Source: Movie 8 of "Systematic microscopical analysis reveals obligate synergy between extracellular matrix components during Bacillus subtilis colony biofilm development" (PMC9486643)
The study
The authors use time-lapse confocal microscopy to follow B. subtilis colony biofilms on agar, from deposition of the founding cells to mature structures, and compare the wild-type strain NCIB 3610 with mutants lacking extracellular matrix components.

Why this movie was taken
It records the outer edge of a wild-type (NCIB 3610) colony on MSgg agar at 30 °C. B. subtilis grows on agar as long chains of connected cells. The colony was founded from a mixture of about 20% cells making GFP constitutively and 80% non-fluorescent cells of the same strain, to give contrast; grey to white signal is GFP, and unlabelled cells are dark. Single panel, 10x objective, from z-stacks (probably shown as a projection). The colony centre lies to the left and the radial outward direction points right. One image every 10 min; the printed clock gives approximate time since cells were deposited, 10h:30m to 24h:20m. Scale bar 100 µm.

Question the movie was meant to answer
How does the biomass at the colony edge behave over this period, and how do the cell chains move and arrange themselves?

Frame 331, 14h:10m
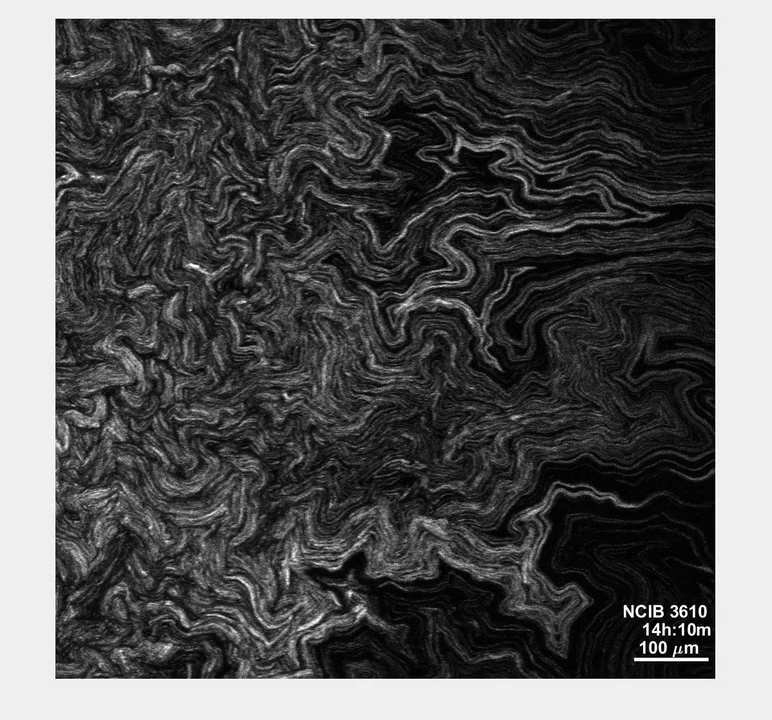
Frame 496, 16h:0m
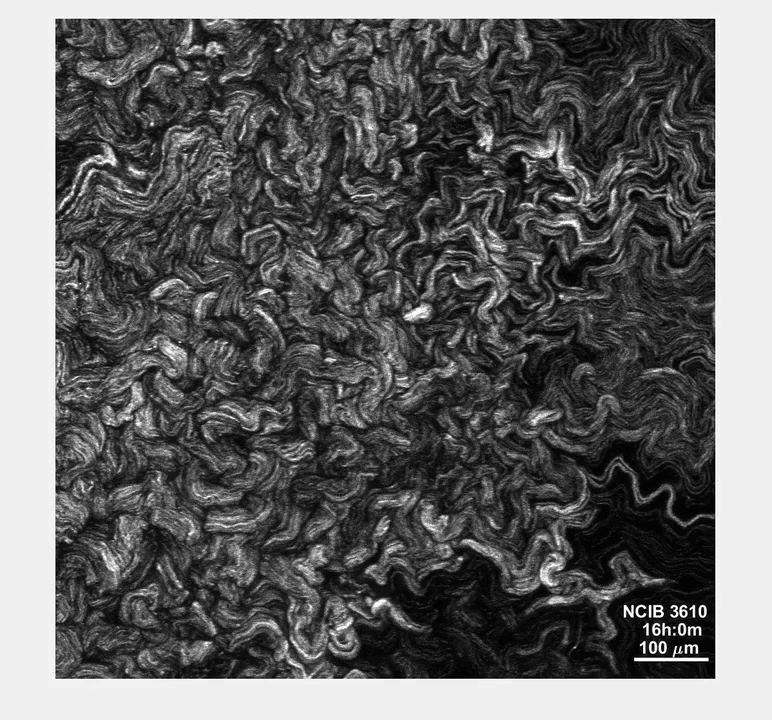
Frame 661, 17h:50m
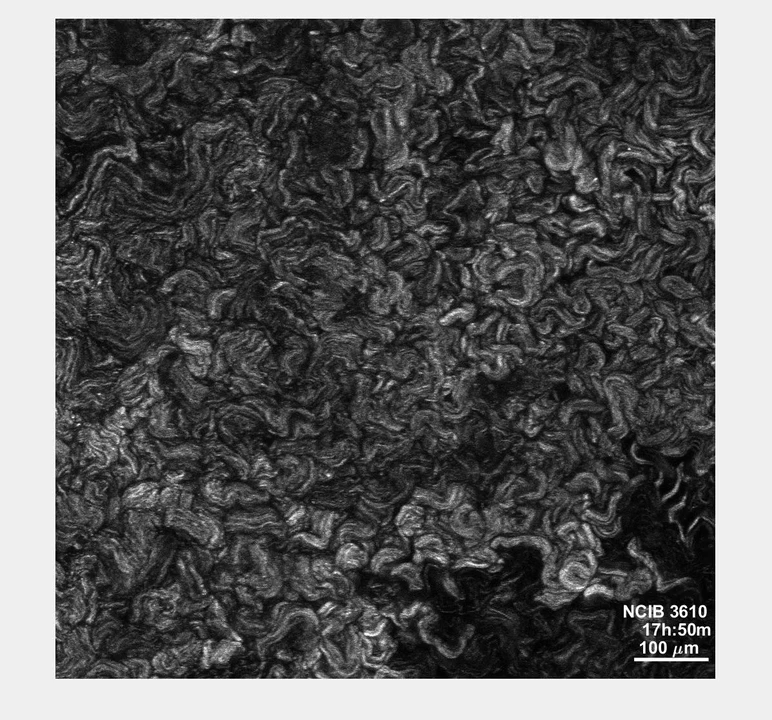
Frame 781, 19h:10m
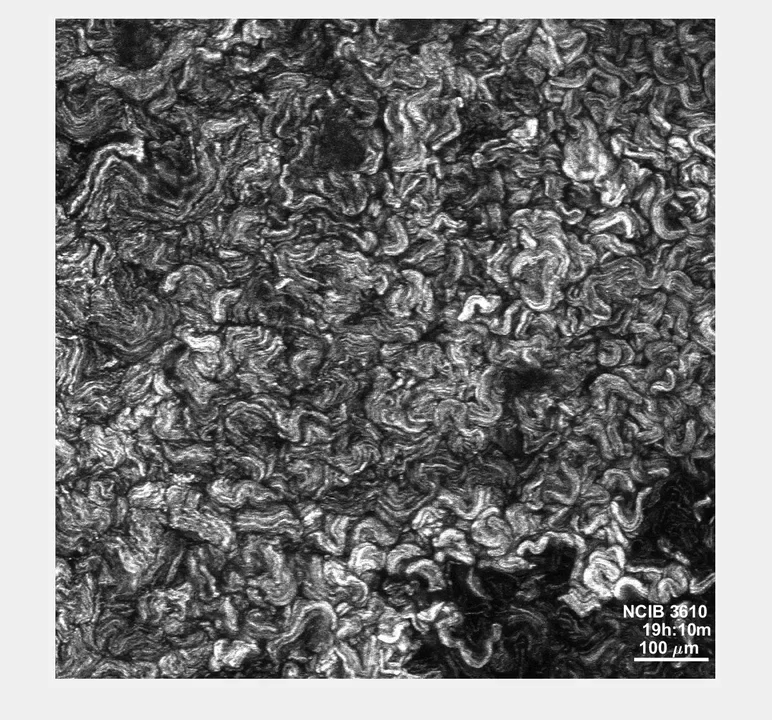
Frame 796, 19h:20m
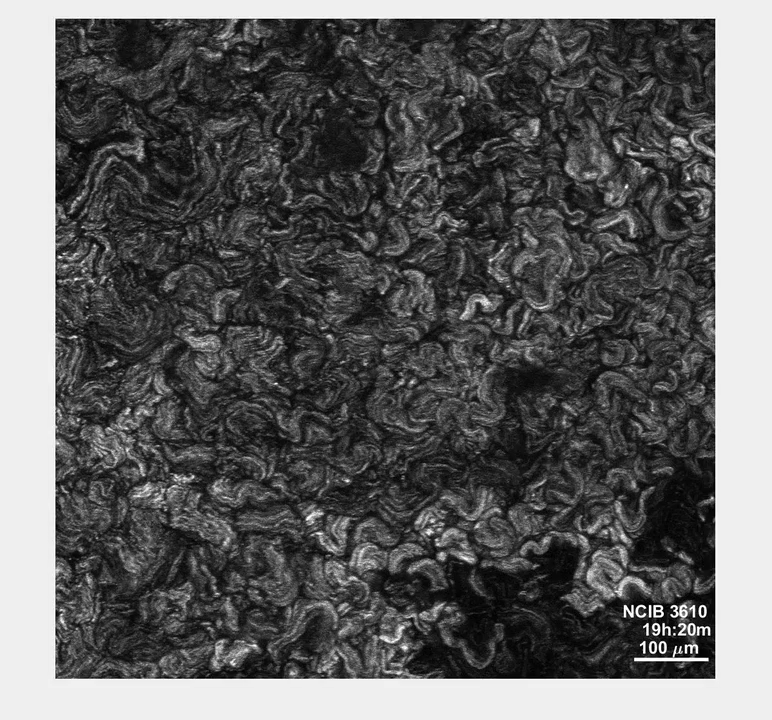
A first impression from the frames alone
Outward flow reverses its grading: strands stretched by the flow are then compressed and buckled by a band that moves outward. Seen: until about 14h10m outer chains outrun inner ones, and the hairpin is drawn into long radial strands. Between about 14h30m and 17h00m the outer chains nearly stall (0.1 µm/min or less), while biomass nearer the centre keeps coming at about 0.4 µm/min. The material between shortens radially by about 10% and crumples, first in mid-field and later farther out. After about 17h10m the outer chains are carried along too. Established: a chain that elongates against resistance should buckle. Inference: the growing margin either slows or uncouples from the chains it leaves behind, so those chains go from tension to compression. Uniform growth with constant friction would not by itself reverse the gradient. A timed rise in agar adhesion or matrix stiffness, or nutrient depletion behind the rim, could.

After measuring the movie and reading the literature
Squeezing band travels outward behind biofilm edge
In two of three wild-type Bacillus subtilis colony fields, cell chains left behind the spreading edge nearly stopped and were then squeezed by a band that swept outward as faster-moving biomass arrived from the interior; why this happens is untested.

First, what is not tested: the cause. There are no z-planes, force measurements or matched replicates here, and the front could not be tracked automatically.

Colony edges of Bacillus subtilis advance as a thin layer of cell chains. The first reader proposed that chains left behind are first stretched, then squeezed. In this movie they are.

Velocimetry shows stretching near the departing front (about +0.4 per hour at 12.9 h). The chains then nearly stop: at about 540 um across the field, outward speed falls to 0.17 um/min at 15h10m and recovers to 0.52 by 16h30m. Where faster inner material meets stalled outer material, radial strain rate turns negative, to -0.07 to -0.13 per hour. Bootstrapping excludes zero at 13 of 14 steps, and all three vertical thirds agree. The band moves outward at about 2.6 um/min, unevenly. Of six tracked intervals, four shorten by 13-17%, one by 5% and one not at all. One radial strand visibly crumples. Drift cannot do this, because a uniform shift adds no gradient. From about 19 h the field stretches radially again at 0.04 per hour.

The count in wild type is 2 of 3 fields. Movie 25 repeats it more strongly, up to -0.29 per hour, moving at about 3.1 um/min. Movie 16 shows none before it ends near 14h40m, a time when the main movie already has a band. None of five mutant fields has a comparable band. The two matched edge movies, sipW and bslA, show stretching that decays to zero; a second bslA field has weak negative patches; tapA and epsH fields barely move. Matrix dependence is therefore only suggested.

The reader's mechanism needs changing. The paper's example front is linear in time to 14 h, and stalled chains speed up again as the band passes. The simplest account is that interior tissue begins to translate outward and pushes into stalled chains. That is inference. The main rival is an upper layer sliding over a stationary one: the paper sees no outward motion at the agar face, image correlation drops in the band, and one of four velocity histograms has two humps.

The source paper describes bundling chains and wild-type-only interior motion at 0.87 um/min; its landmark tracking stops before this event. Left as new is the stall, sign reversal and travelling band. Friction-driven buckling and swelling-driven wrinkling are known.

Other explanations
(a) Overriding layer: a moving upper layer slides over a stalled lower one, and the projection shows whichever is brighter. For: no outward motion at the agar face in the paper; correlation peaks of 0.49-0.55 in the band against 0.64-0.77 overall, and a two-humped velocity histogram at 14.55 h in Movie 25. Against: the other three histograms (13.65, 14.25, 14.85 h) are broad with intermediate values, and one strand is seen to zigzag. About 30%; may coexist. The deciding test, velocimetry per z-plane, could not be run.
(b) The first reader's version, in which the margin slows. Against: the paper's example front is linear in time to 14 h (Fig. 3B). Uncoupling of chains from the margin fits, but cannot alone explain their re-acceleration. About 8% as sole cause.
(c) Fading local growth behind the rim only. Explains the decay of stretching in the sipW and bslA edges, not negative strain. About 5%.
(d) Drift, focus or display scaling: drift adds a constant velocity, images were locally contrast-normalised, and the band is local and moving. Excluded for the sign of strain.
(e) A change everywhere at once: against, the sign change is a moving band.

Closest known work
PMC9486643 (source; opened) is nearest: WT-only outward interior motion and chain bundling. What is left as new is the kinematics: stall, sign change and a travelling compressive band at the leading side of that interior motion.
PMC6533293 (opened, passages): chaining B. subtilis 168 buckles under friction as chains elongate, with edge instabilities and 3D structures at defects. Same buckling principle, from local elongation; no outward compressive band in the passages read.
PMC12934947 (opened, passages): swelling by gamma-PGA plus EPS stiffness gives compression and wrinkling at colony scale. Similar mechanics; no edge velocity field in the passages read.
Not opened, abstract openings only: PMC6453567 (V. cholerae wrinkling and delamination); PMC4403855 (van Gogh bundles push outward at the edge); PMC12919038 (sporulation wave and narrow growth front); PMC5569112 (matrix osmotic swelling in V. cholerae).

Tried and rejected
Automatic front detection by thresholding failed three times, so no lag behind the front was measured and whether the margin slows after it leaves the field is unknown. A check stopped on that error, so chain-orientation order and close-up crops were not obtained; buckling rests on the strand seen in a check and on the measured shortening. A first batch on two mutants gave no output and was redone. The first velocimetry pass capped at 2.77 um/min and was redone with a wider search. WT from below (Movie 18) was not opened: movie limit reached. mmc11 (tapA tasA, from 0.5 h) was opened but covers the wrong time window; mmc26 (bslA) was opened and not measured. Per-plane velocimetry needs z-stacks not available here. Literature search was limited to six queries in openly licensed papers.

